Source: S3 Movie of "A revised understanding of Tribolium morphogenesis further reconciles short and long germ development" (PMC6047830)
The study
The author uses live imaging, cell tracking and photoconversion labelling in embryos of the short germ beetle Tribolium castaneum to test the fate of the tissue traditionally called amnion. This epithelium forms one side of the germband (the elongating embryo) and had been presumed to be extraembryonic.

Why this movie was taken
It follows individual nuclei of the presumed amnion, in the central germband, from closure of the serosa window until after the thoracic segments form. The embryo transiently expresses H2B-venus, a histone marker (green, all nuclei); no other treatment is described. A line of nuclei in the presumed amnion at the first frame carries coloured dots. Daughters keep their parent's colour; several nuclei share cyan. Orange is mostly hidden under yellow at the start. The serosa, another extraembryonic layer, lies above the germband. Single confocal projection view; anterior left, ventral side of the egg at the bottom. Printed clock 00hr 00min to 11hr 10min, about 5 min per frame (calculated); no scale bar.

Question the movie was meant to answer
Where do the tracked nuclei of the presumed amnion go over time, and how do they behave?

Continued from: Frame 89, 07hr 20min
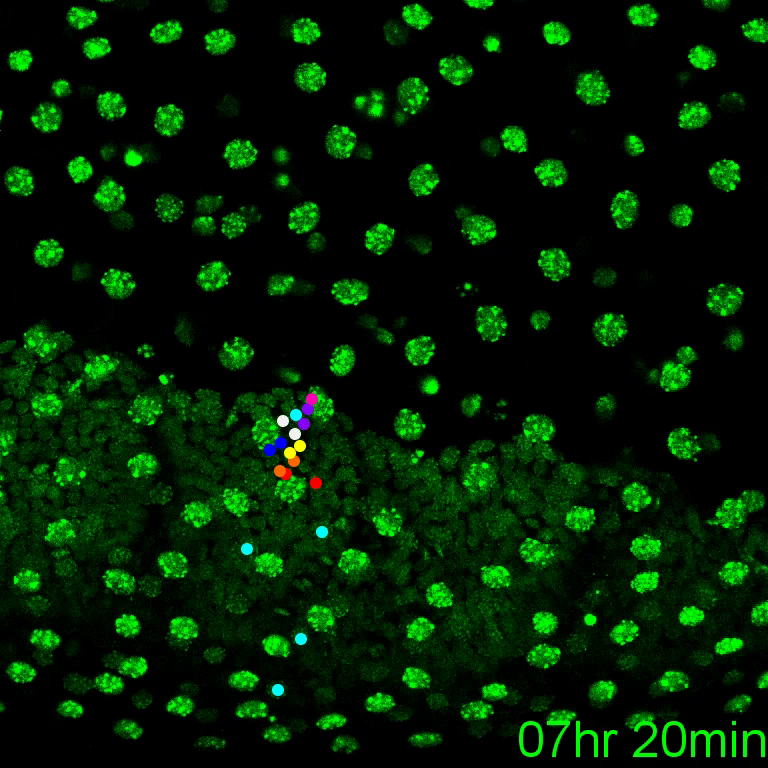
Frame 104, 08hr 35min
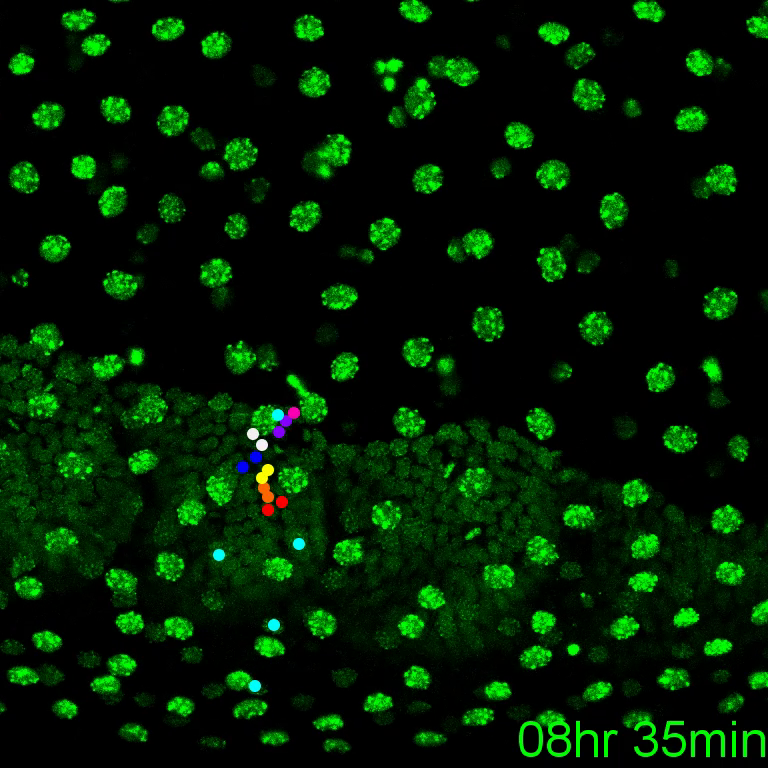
The presumed amnion's leading cells move farther from the germband's edge, along what is probably the ectodermal face. Red, orange and yellow shift medially about twice as far as magenta, purple and white, so the lateral group gradually lengthens mediolaterally. Blue now separates outward from yellow, leaving the lateral lineages in almost a complete mirror of their starting order, as expected of a sheet turning around an edge. The first cyan nucleus draws level with magenta by about 08hr 10min, so an originally medial cell has reached the margin in projection; the companion tracking still follows it in the presumed amnion, so it has probably come up to the bend without turning.

On the medial side, the gap behind the first cyan nucleus widens, but the next two cyan nuclei shift ventrally while the fourth shifts dorsally, narrowing their separation. Stretching is therefore uneven.

The germband is also becoming segmented: a groove sharpens just posterior to the tracked cells, with a notch in the margin, probably marking a thoracic segment boundary. The germband slides anteriorly, back, then anteriorly again beneath a nearly fixed serosa. Untracked nuclei form metaphase plates, but no tracked nucleus visibly divides.

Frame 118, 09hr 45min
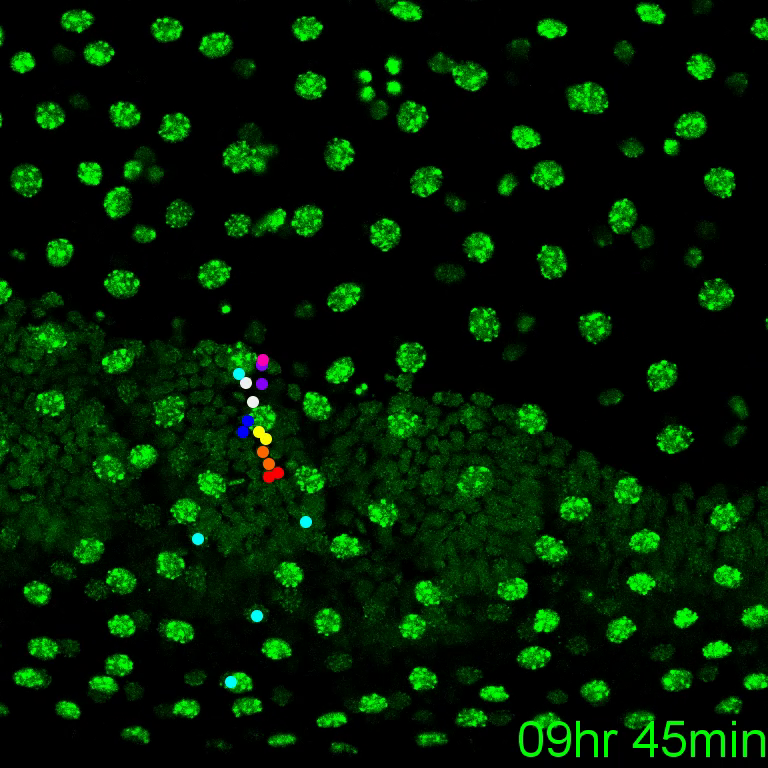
The germband's lateral flank is now spreading dorsally over the yolk, carrying the presumed amnion with it. Margin and lateral nuclei advance mostly before 09hr 00min, slip back and hold, then advance again in the last five minutes. The yolk cluster does not follow, so this looks more like tissue widening than the earlier joint rotation.

Movement is graded: magenta, purple and white shift farthest, red less, and the medial cyan nuclei least. The lateral line therefore lengthens mediolaterally while keeping its mirrored order, so these cells, probably on the ectodermal face apart from magenta at the edge, now behave as part of the growing flank. The medial cyan nuclei spread apart mediolaterally, and the second and third also separate along the anterior-posterior axis, so the remaining presumed amnion is probably being stretched in both directions, although curvature may contribute.

The first cyan nucleus falls medial to magenta instead of moving outside it, and the companion tracking keeps it in the presumed amnion, so it apparently stays on that face close to the bend. No tracked nucleus visibly divides.

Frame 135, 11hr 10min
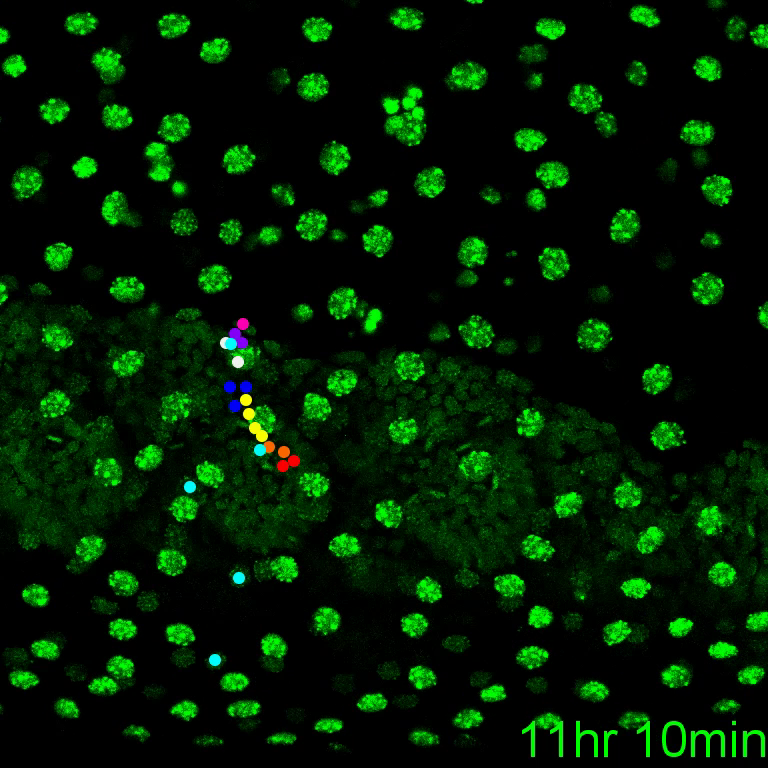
The remaining presumed amnion is being drawn quickly toward the germband's edge, sliding across tracked relatives that have already turned. The second cyan nucleus runs steadily dorsally and anteriorly, passes red by about 10hr 50min and ends beside orange and yellow, while red itself barely advances. Such passing without disrupting the mirrored lateral order is best explained by cells on opposite faces. The companion tracking of the same embryo agrees, keeping all five cyan nuclei in the presumed amnion and magenta at the edge to the end, while the lineages that had turned are no longer followed there. The more medial cyan nuclei advance more slowly overall than the second, so this face keeps stretching. The first cyan nucleus stays medial to magenta, with no sign of having turned.

Yellow and blue lineages enter a second round of division: three yellow nuclei by 10hr 05min and four by 10hr 50min, three blue by 10hr 25min. Magenta and cyan have not visibly divided. The turned cells thus proliferate as part of the growing flank, which spreads dorsally after 10hr 15min, with a partial slip back before the end, while the yolk cluster moves ventrally. The intersegmental groove deepens between bulging lobes, probably thoracic segments with early limb buds.

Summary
The presumed amnion behaves as an epithelial sheet continuous with the ectoderm, and its lateral part turns around the germband's edge. At 00hr 00min the tracked nuclei run from red at the margin to cyan near the midline. By 01hr 40min the lateral cells bunch at the edge and their order begins to reverse, red and orange falling behind the margin as cells from farther in arrive. Purple and magenta lead by 03hr 25min, and by 07hr 20min the lateral order is nearly mirrored. Tracked cells divide from about 04hr 20min, hours after turning began, so division does not start it. From 08hr 35min the lateral line lengthens as the flank spreads dorsally and segmental grooves form. The medial cyan nuclei spread apart, probably as their epithelium stretches toward the edge. By 11hr 10min red and orange lie at the dorsal side of a bulging thoracic lobe, probably an early limb bud. The germband shifts repeatedly beneath a nearly stationary serosa.

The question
Seven lateral lineages move to the edge, reverse order and end in the segmented flank, with magenta outermost and red innermost (compare 00hr 00min, 03hr 25min, 07hr 20min and 11hr 10min). Most cyan nuclei remain medial and spread apart; one reaches the margin without turning, and another passes red late on the opposite face. This projection shows paths and behaviour clearly but hides depth, so turning is inferred from order. The author's companion tracking of the same embryo (S2 Movie) supplies the layer: it drops nuclei as they join the ectoderm, red after about 00hr 35min, yellow 00hr 45min, blue 01hr 30min, white 02hr 05min and purple about 03hr 25min (orange has no distinct label there). It keeps magenta at the edge and all five cyan nuclei in the presumed amnion to the end. Together the movies support an embryonic contribution from the lateral presumed amnion, without showing final fate.

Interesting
1. Proliferation follows the turn. All six lineages inside magenta divide, and those with a dated turn do so hours after it; yellow and blue begin a second round by 10hr 25min. Magenta, at the edge, and all cyan nuclei never visibly divide, and the companion tracking shows no increase among 58–59 nuclei that stay in the presumed amnion, while their typical spacing nearly doubles. Ectodermal or limb-bud signals may promote cycling, or the remaining amnion may have left mitosis for the endocycle, as known later in this tissue (PMC11274815). The pattern is clear but the sample of divisions is small. Test with EdU or FUCCI reporters, and by blocking division to see whether turning continues.

2. Daughters stay in a narrow mediolateral file, with four yellow nuclei in a row at 11hr 10min. Flank growth may be oriented by division or by rearrangement with little mixing. I am moderately sure of the file and unsure of its cause. Test by tracking membranes and spindle angles, then disrupting polarity cues such as Toll receptors, which Tribolium needs for cell intercalation (PMC5633189).

3. Germband and yolk shift together repeatedly, sometimes reversing within minutes, while the serosa holds nearly still. The serosa is probably mechanically uncoupled from the germband, and yolk contractions may drive the shifts. The sliding is clear, the driver a guess. Test by imaging yolk actomyosin and inhibiting it locally.

